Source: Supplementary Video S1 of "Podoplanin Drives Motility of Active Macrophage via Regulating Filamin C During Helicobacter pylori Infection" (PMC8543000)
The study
The authors use the mouse macrophage line RAW264.7 to ask what podoplanin (Pdpn), a mucin-type transmembrane protein, does in macrophages. They made lines with Pdpn disrupted by CRISPR/Cas9 or overexpressed and compared them with the parental cells in several assays.

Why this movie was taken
It is the live recording of a scratch (wound healing) assay. Left panel, labelled Wildtype: parental RAW264.7 cells. Right panel, labelled Pdpn-KO: a Pdpn-knockout clone. Cells at about 90% confluency or more in a 96-well plate were scratched with a 10 µl pipette tip in fresh DMEM with 10% serum; the methods list no added stimulus for this assay, although the figure heading mentions LPS. The images are greyscale, with no fluorescent marker described. A JuLi BRD04 live cell imager took a picture every 5 min for 24 h; the file has about 249 distinct frames, so it may not cover all of it. No clock or scale bar is visible in the first and last frames.

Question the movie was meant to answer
How do cells with and without Pdpn compare in shape, movement and behaviour around the scratched area over time?

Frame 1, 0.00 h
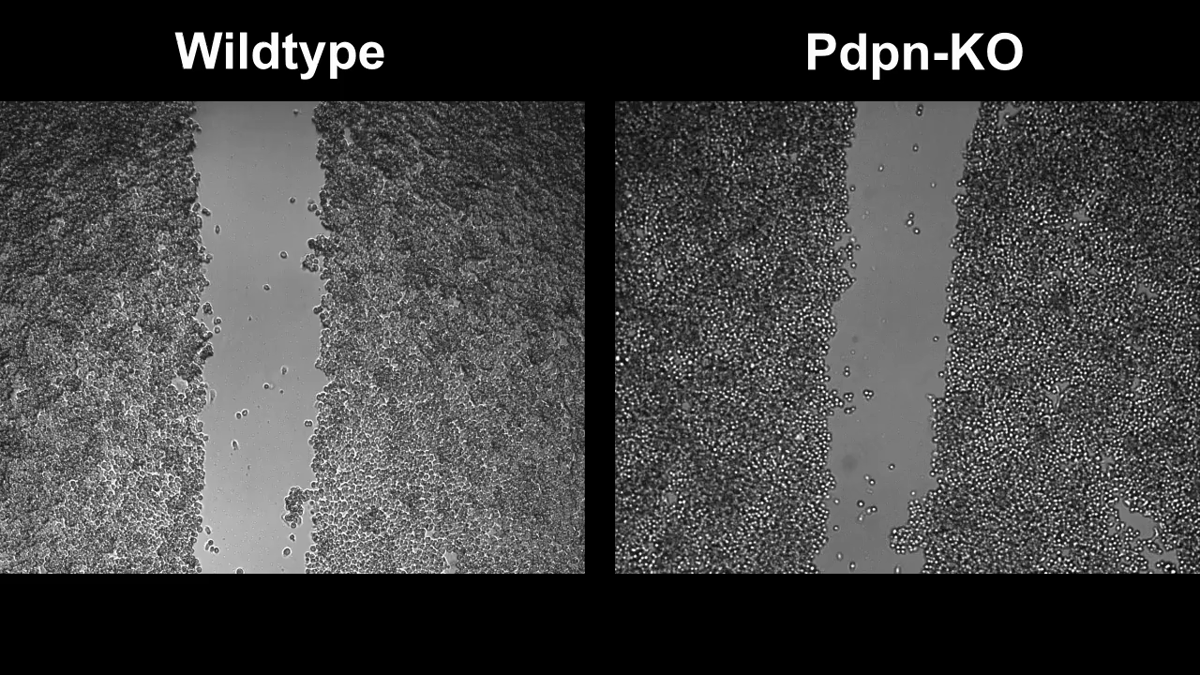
The system is two sheets of RAW264.7 macrophages, each just cut by a pipette tip. Macrophages generally lack the strong cell-cell junctions that let an epithelium advance as a unit, so any repopulation should depend largely on individual cells: actin polymerisation pushes out lamellipodia, new adhesions grip the substrate, and myosin contraction pulls the rear along. In other cells, podoplanin's short cytoplasmic tail binds ezrin and moesin, linking the membrane to cortical actin [PMC6386838] and influencing RhoA signalling. The assay asks whether losing it alters macrophage shape, spreading and entry into free space. The answer is not a given: in bone-marrow macrophages, podoplanin loss did not significantly change scratch closure [PMC8215360]. Division can also help fill a gap over a day, so closure alone will not measure migration.

At this moment neither population has visibly responded. Both are densely packed, the gaps are of similar width, and the margins are ragged, with clumps pushed up by the tip and a few stranded cells, mostly rounded, on the bare surface. Most wild-type edge cells are compact, although one beside the left margin is already thin and elongated. Knockout cells look more like separate, bright spheres, which could mean weaker spreading or attachment, but focus and illumination differ between the panels, so this is not yet a podoplanin effect.

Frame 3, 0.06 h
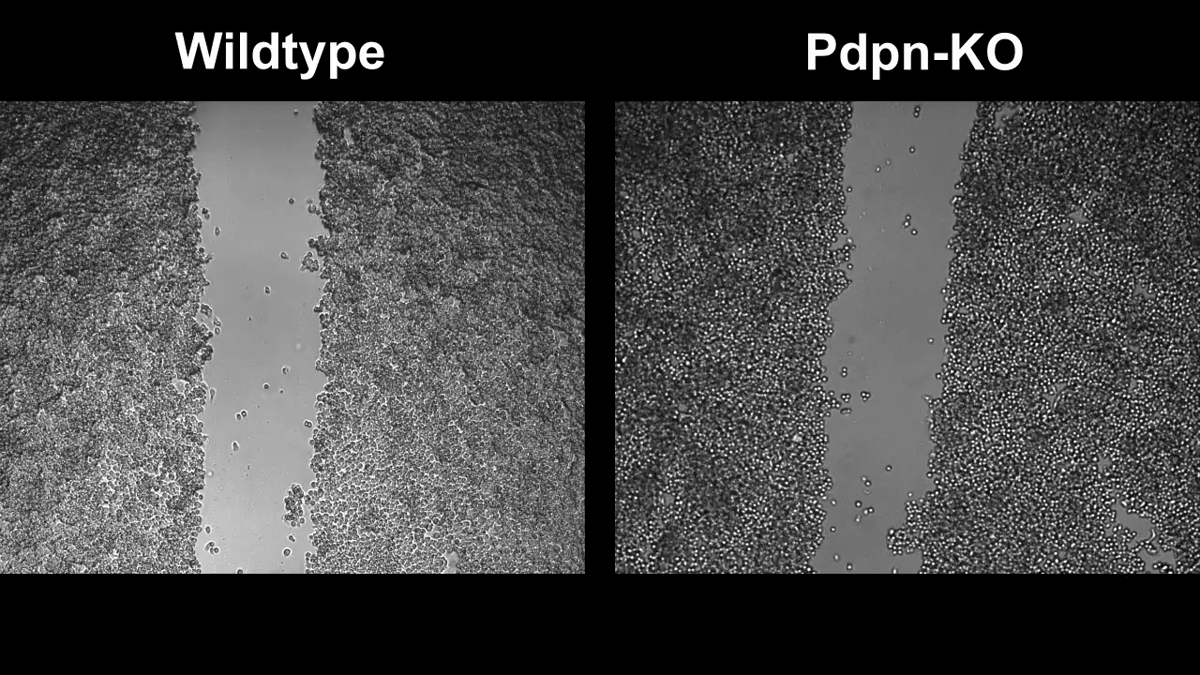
Over one imaging interval, a few minutes, neither sheet has advanced: the wild-type gap keeps its width, and the small displacement of the whole knockout field is stage drift rather than migration. What has begun is shape change in single wild-type cells. Beside the left margin, a detached cell that was round is now flatter and drawn out, and a couple of stranded cells in the gap have become slightly oval or pointed while staying in place. This is probably early respreading, with actin-driven protrusion and new adhesions starting to reshape the cell, since such remodelling takes minutes while crossing the gap takes hours. A cell merely settling or tilting could look similar.

Knockout cells along both margins and those stranded in the gap show no clear shape change yet. One interval is too short to read as a genotype difference.

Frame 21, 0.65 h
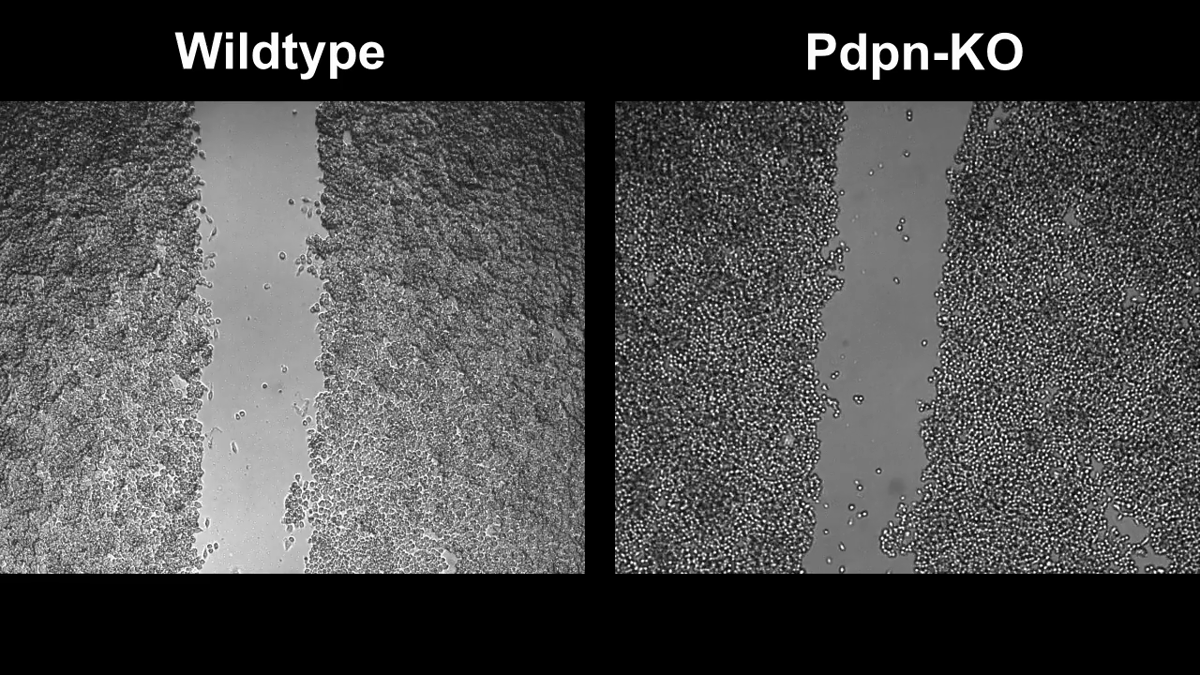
The wild-type macrophages are starting to spread, one cell at a time. Along both margins, more edge cells have become elongated or pointed and some now sit slightly apart from their neighbours. Several stranded cells have drawn out, including one near the lower left margin with a long thin process, though others remain round. Beside the right margin one cell is now broad, thin and ragged, so full flattening is already possible within 40 minutes. This strengthens the earlier reading of respreading: probably actin-driven protrusions are finding new adhesions. The gap is still essentially as wide, so polarisation precedes net advance, and the edges show no clear recoil.

The knockout cells stay round and bright, and most stranded ones keep their mutual spacing while the field drifts, showing no sustained spreading or crawling. A small notch opens in the right margin, probably from local rearrangement, and a cell appears abruptly in the gap, more likely settling from the medium than migrating.

An early difference in spreading is therefore emerging. Weaker adhesion or altered cortical tension after Pdpn loss could explain it, but so could clone variation, scratch damage or differing focus.

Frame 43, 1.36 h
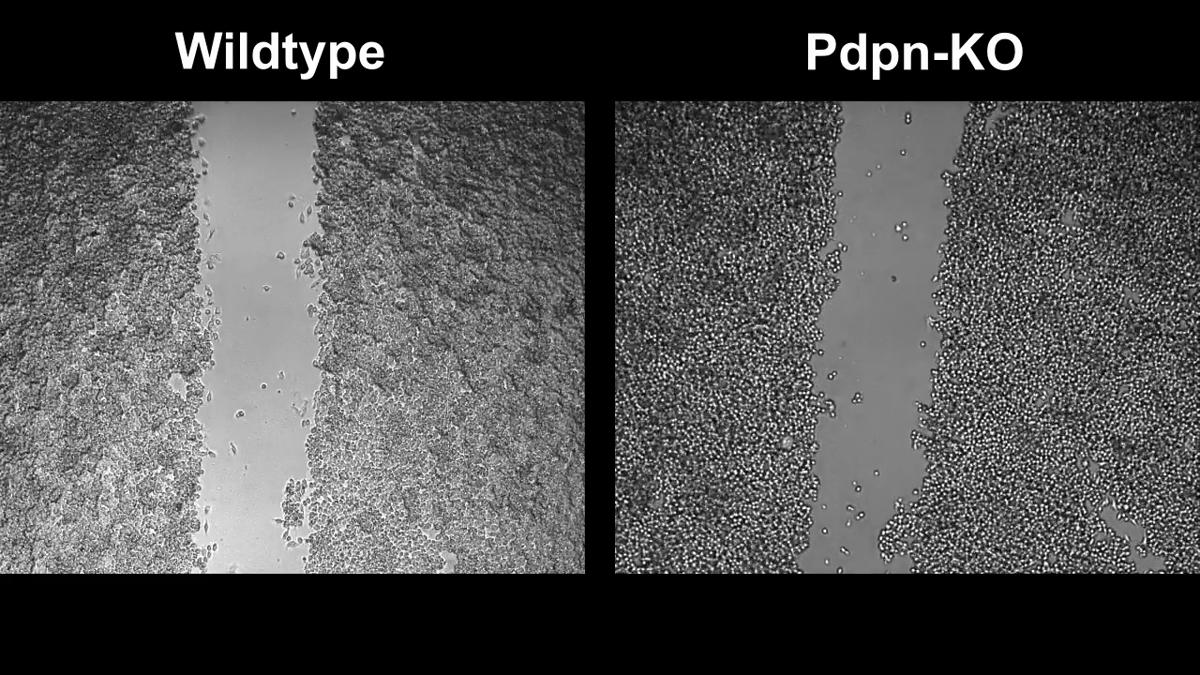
The wild-type macrophages keep remodelling without yet repopulating the wound. Thin, pointed cells stay close to both margins, and the spindle-shaped cell stranded in the gap changes tilt but hardly moves. The long process near the lower left margin has shortened, which fits exploratory extension and retraction: a protrusion that fails to form firm adhesions is probably pulled back. The broad, ragged cell beside the right margin stays spread. Beside the detached island, a tapered cell now points into the gap.

Inside the left sheet, the wild-type cells rearrange too: a small opening near the margin becomes rounder and slightly larger, while a slit higher up closes. Local contraction and cell shuffling probably redistribute the crowd without moving the edge.

Most knockout cells remain round, and stranded clusters hold nearly the same spacing. The right-margin notch persists beside a small projecting clump, but lower on that margin one cell has put out a thin, ragged protrusion, the first clear sign of knockout spreading. One isolated knockout cell loses its bright outline and stays dark, perhaps from flattening or damage. A difference in shape therefore persists, but neither genotype shows a clear closure advantage.

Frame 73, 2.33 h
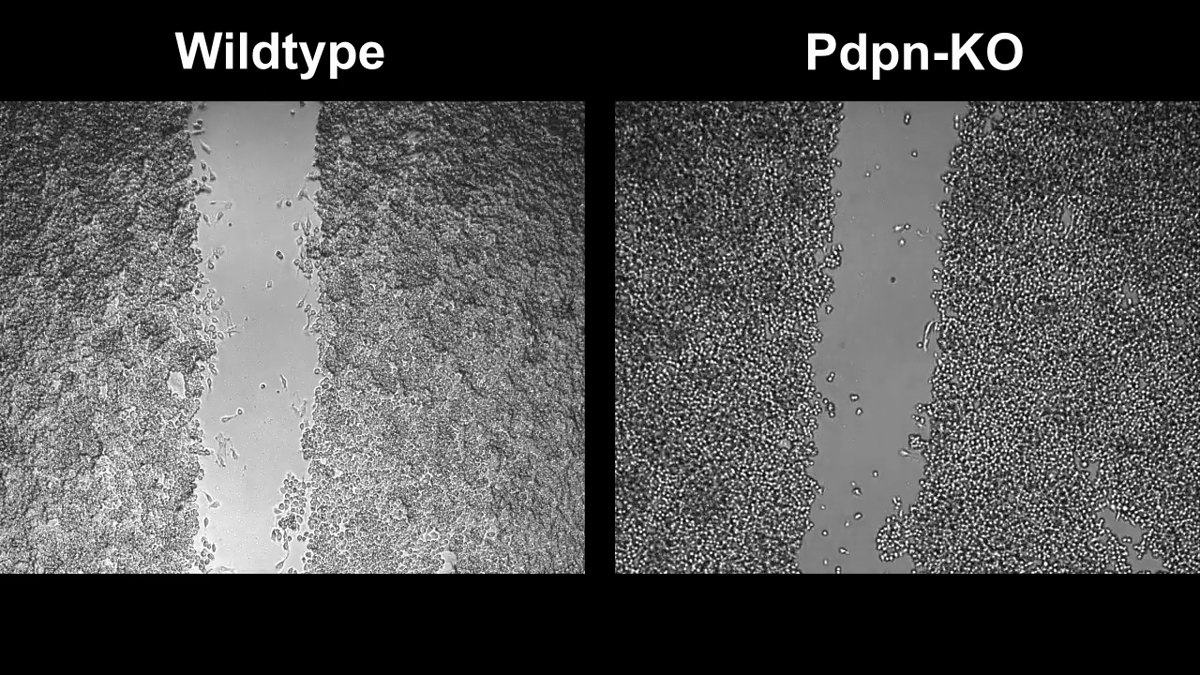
The wild-type macrophages are now spreading more widely, and their gap has begun to narrow, its open area down by about a tenth since 1.36 h. Near the spindle-shaped cell stranded in the gap, a second, broad, thin and ragged cell appears abruptly at about 2.0 h and stays spread; it probably came from the nearby margin or the medium. The spindle cell itself rounds up and then grows a tail. A round pair nearby becomes a dumbbell, then a tadpole with a long process. At the left margin, a long curved process later gives way to a fan-like extension. Another stranded cell, near the upper right margin, turns from one round body into a touching pair between 2.20 and 2.33 h, probably by division. The hole inside the left sheet lengthens, suggesting local tension or rearrangement.

Some knockout cells now spread too. Long, slender cells line part of the right margin from about 1.75 h, and a stranded cluster puts out a thin extension. From 2.1 h a broad, faint, ragged cell lies off the right margin and reaches toward a stranded trio. Loss of Pdpn therefore abolishes neither elongation nor flattening, although most visible knockout cells remain round and their gap has not narrowed.

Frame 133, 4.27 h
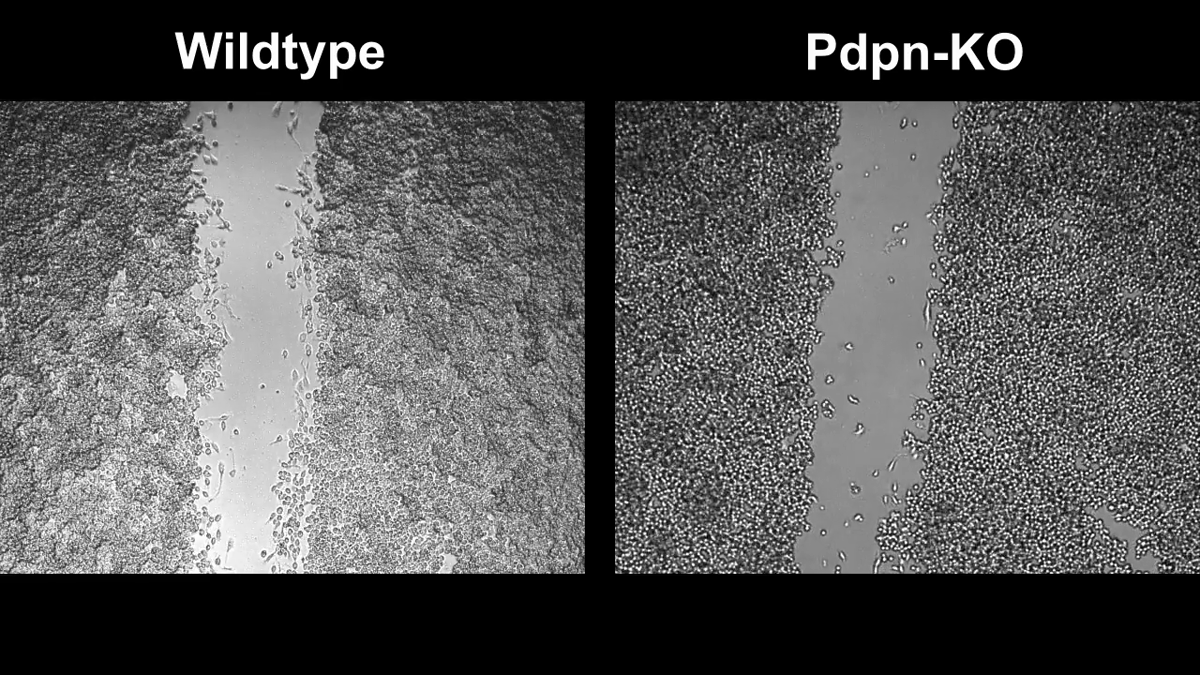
The wild-type macrophages are shifting from spreading in place to dispersing as individuals. The detached clump beside the lower right margin loosens, its cells separate, and a fringe of spaced, often elongated cells now lines much of the right margin. The open strip loses about a fifth of its area, mainly through this fringe, while the packed sheet behind barely advances. This fits weak cohesion and individual crawling, though respreading of scraped cells contributes.

Broad spreading proves unstable: the ragged, thin cell beside the stranded tadpole folds up at about 2.7 h, probably because protrusion outpaced durable adhesion. Long, slender processes then appear nearby. The large hole in the left sheet persists while a smaller one opens above it, suggesting cells still pull apart locally.

Knockout cells also rearrange and spread. A slit inside the right sheet closes by about 3 h, many more elongated cells appear along the right margin, and the clump at its lower end starts to loosen. The faint, ragged cell crawls in among the stranded trio and stays flattened there. Most knockout cells still stay round, and their gap loses only about 5% of its area. They are therefore motile and can flatten, but disperse less so far; weaker adhesion remains only one possible explanation.

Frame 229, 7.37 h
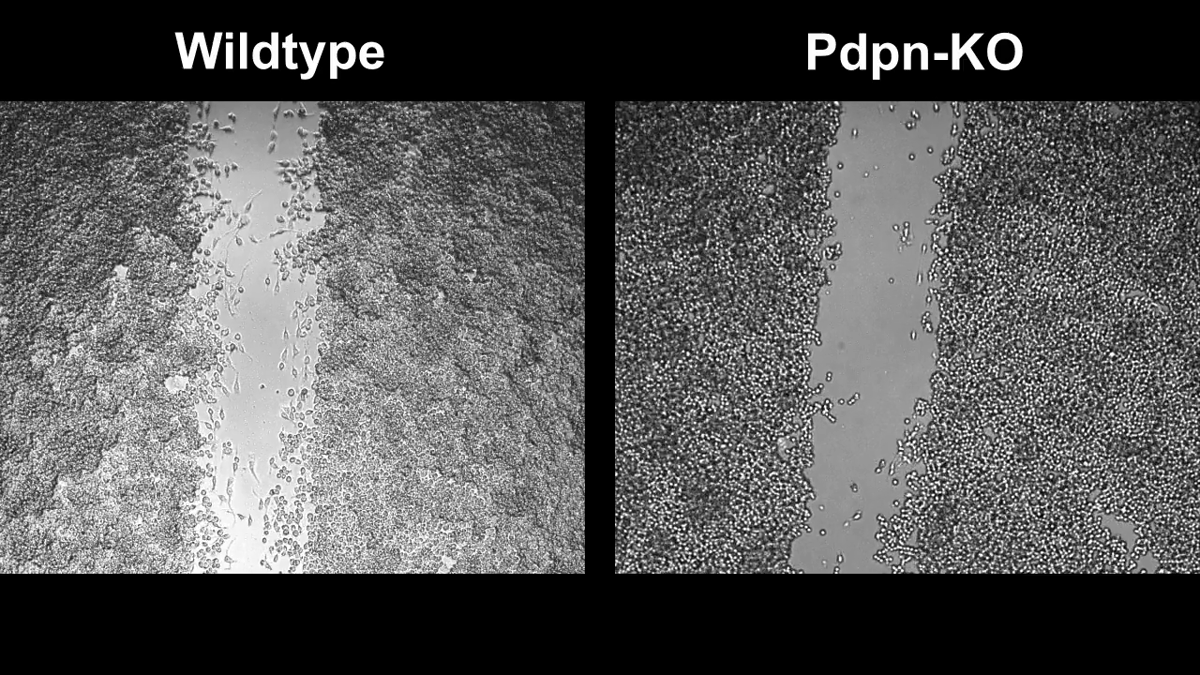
The wild-type macrophages are now invading the gap as scattered individuals from both sides, and about half of the original open area is gone. The left margin, sparse at 4.27 h, gains a loose fringe of its own, and by 7.37 h spindle-shaped and long-tailed cells reach well into the open strip. Two small round bodies in mid-gap hold their places, so this spread is active crawling rather than drift or flow. The invaders point in varied directions, some along the margin, which suggests weakly directed wandering out of the crowd; the long tails probably mark rears that release slowly. The packed edge barely advances. Behind it, the large hole persists and becomes rounder.

The knockout cells do move and elongate: slender, long-tailed cells lie along the right margin, mostly parallel to it, and short rows gather beside the left margin. One large slender cell there rounds up abruptly at 6.27 h, stays spherical for about half an hour, and by 7.0 h has become a cluster of several small cells, so division adds knockout cells at the edge. Most stay compact or close to their margin, leaving the centre largely empty. The genotype difference is therefore now mainly one of dispersal, although a single clone cannot tie it to Pdpn.

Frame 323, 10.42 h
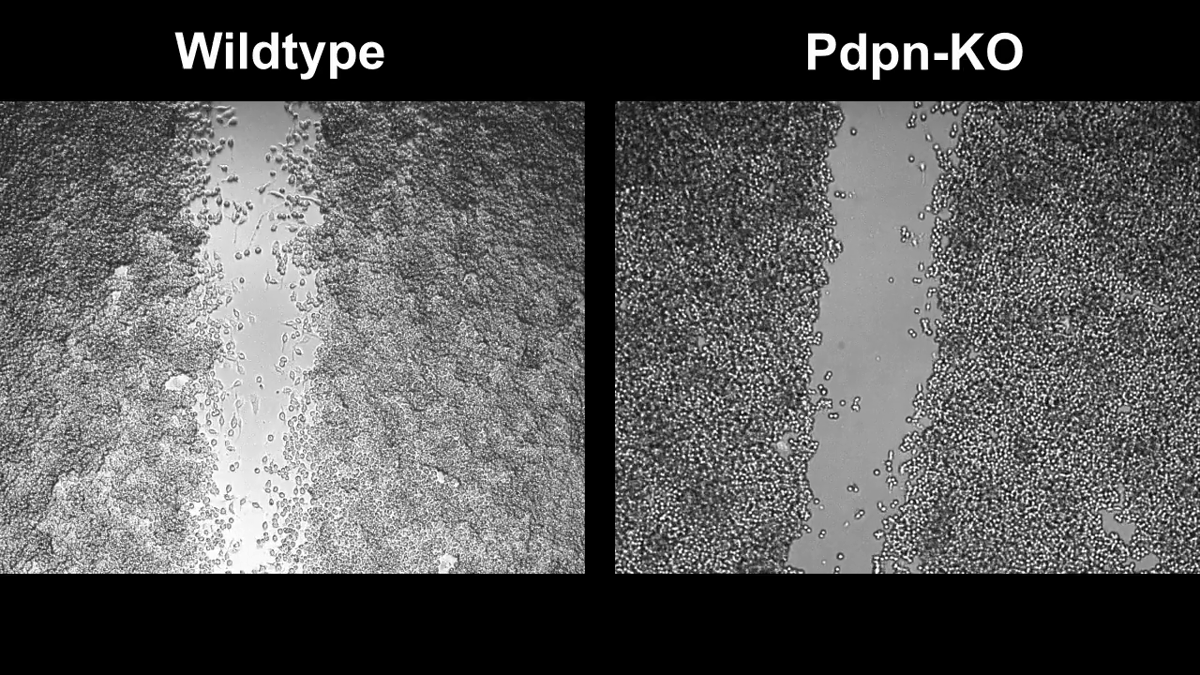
The wild-type macrophages keep colonising the gap as individuals, so the fringes on both sides thicken and nearly meet in places near its top and bottom, while a sparser strip persists in the middle. The packed edges hardly move, so the fringe probably grows by release of cells from the crowd, perhaps with some division. Individual shape keeps cycling: many long-tailed mid-gap cells seen until about 8.4 h give way to shorter, rounder ones, while very long processes are still present in the upper gap at 10.42 h. A few broad, thin cells appear near mid-gap around 9.4 h, one lasting to 10.42 h. This fits repeated protrusion, rear release and retraction rather than one settled migratory form. The large hole in the left sheet becomes smaller and flatter, suggesting neighbours are slowly closing in.

The knockout cells reshuffle locally, and the loose lower right margin fills. Division is now plain: an isolated round cell stranded low in the gap splits within one interval at about 9.2 h, and its daughters stay touching in place. Crawling persists too, as a small thin cell wanders through the left half of the upper gap from about 8.7 h. Such travellers are rare, the centre stays nearly empty, and the gap is scarcely narrower. The dispersal deficit therefore looks sustained, without being a block on division or motility.

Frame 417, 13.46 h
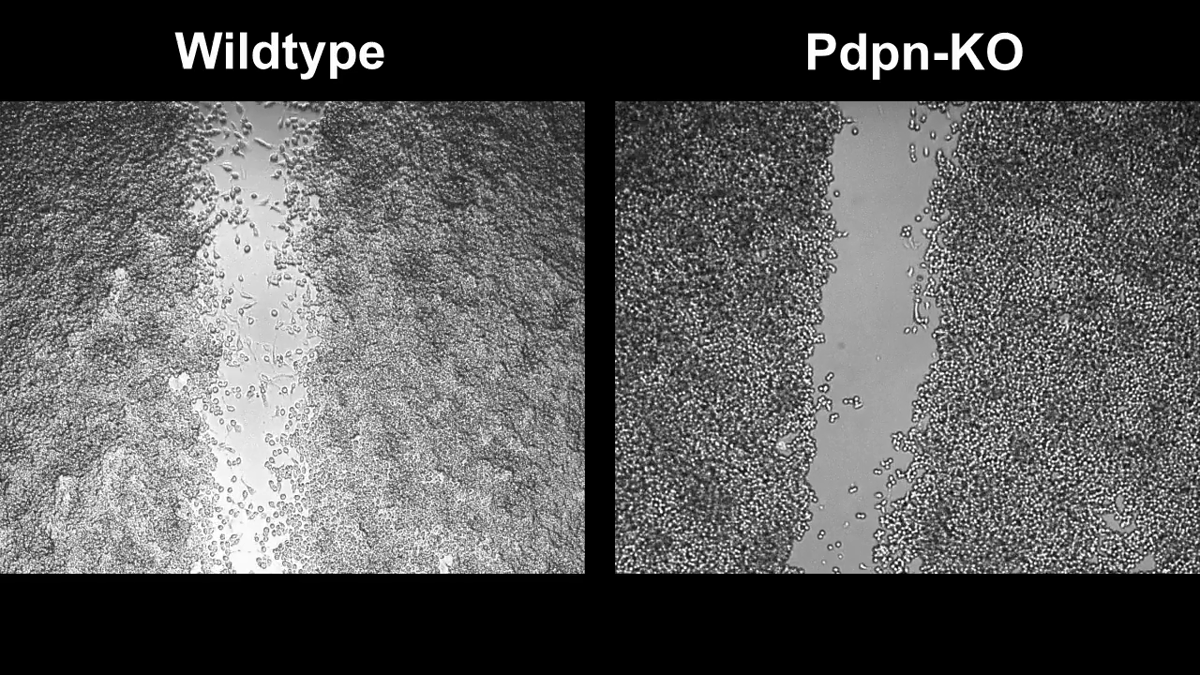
The wild-type macrophages keep dispersing one by one, and the sparse strip in mid-gap is now dotted with cells from both fringes, although it remains open. Slender, pointed cells are prominent there around 12 to 12.5 h, lying at varied angles beside rounder ones, and the long-tailed cells near the upper gap become fewer. This supports cycling between protrusion and retraction, with little shared direction. The packed edge still barely advances, so spreading out from the crowd, perhaps helped by division, remains the likelier route than sheet movement. The large hole in the left sheet shrinks further and becomes notched as cells encroach on it.

The knockout cells also close space locally: an opening deep in the right sheet shrinks and breaks up, and a few cells along the right margin become elongated. Another cell stranded low in the gap divides at about 11 h; its daughters separate and rejoin but settle close by. A lone cell also wanders through the upper centre from 11.2 to 12.7 h. Division and motility therefore both continue, yet few cells occupy the centre. What seems limited is the number that leave for open substrate, probably through weaker spreading, adhesion or polarity, which these images cannot separate.

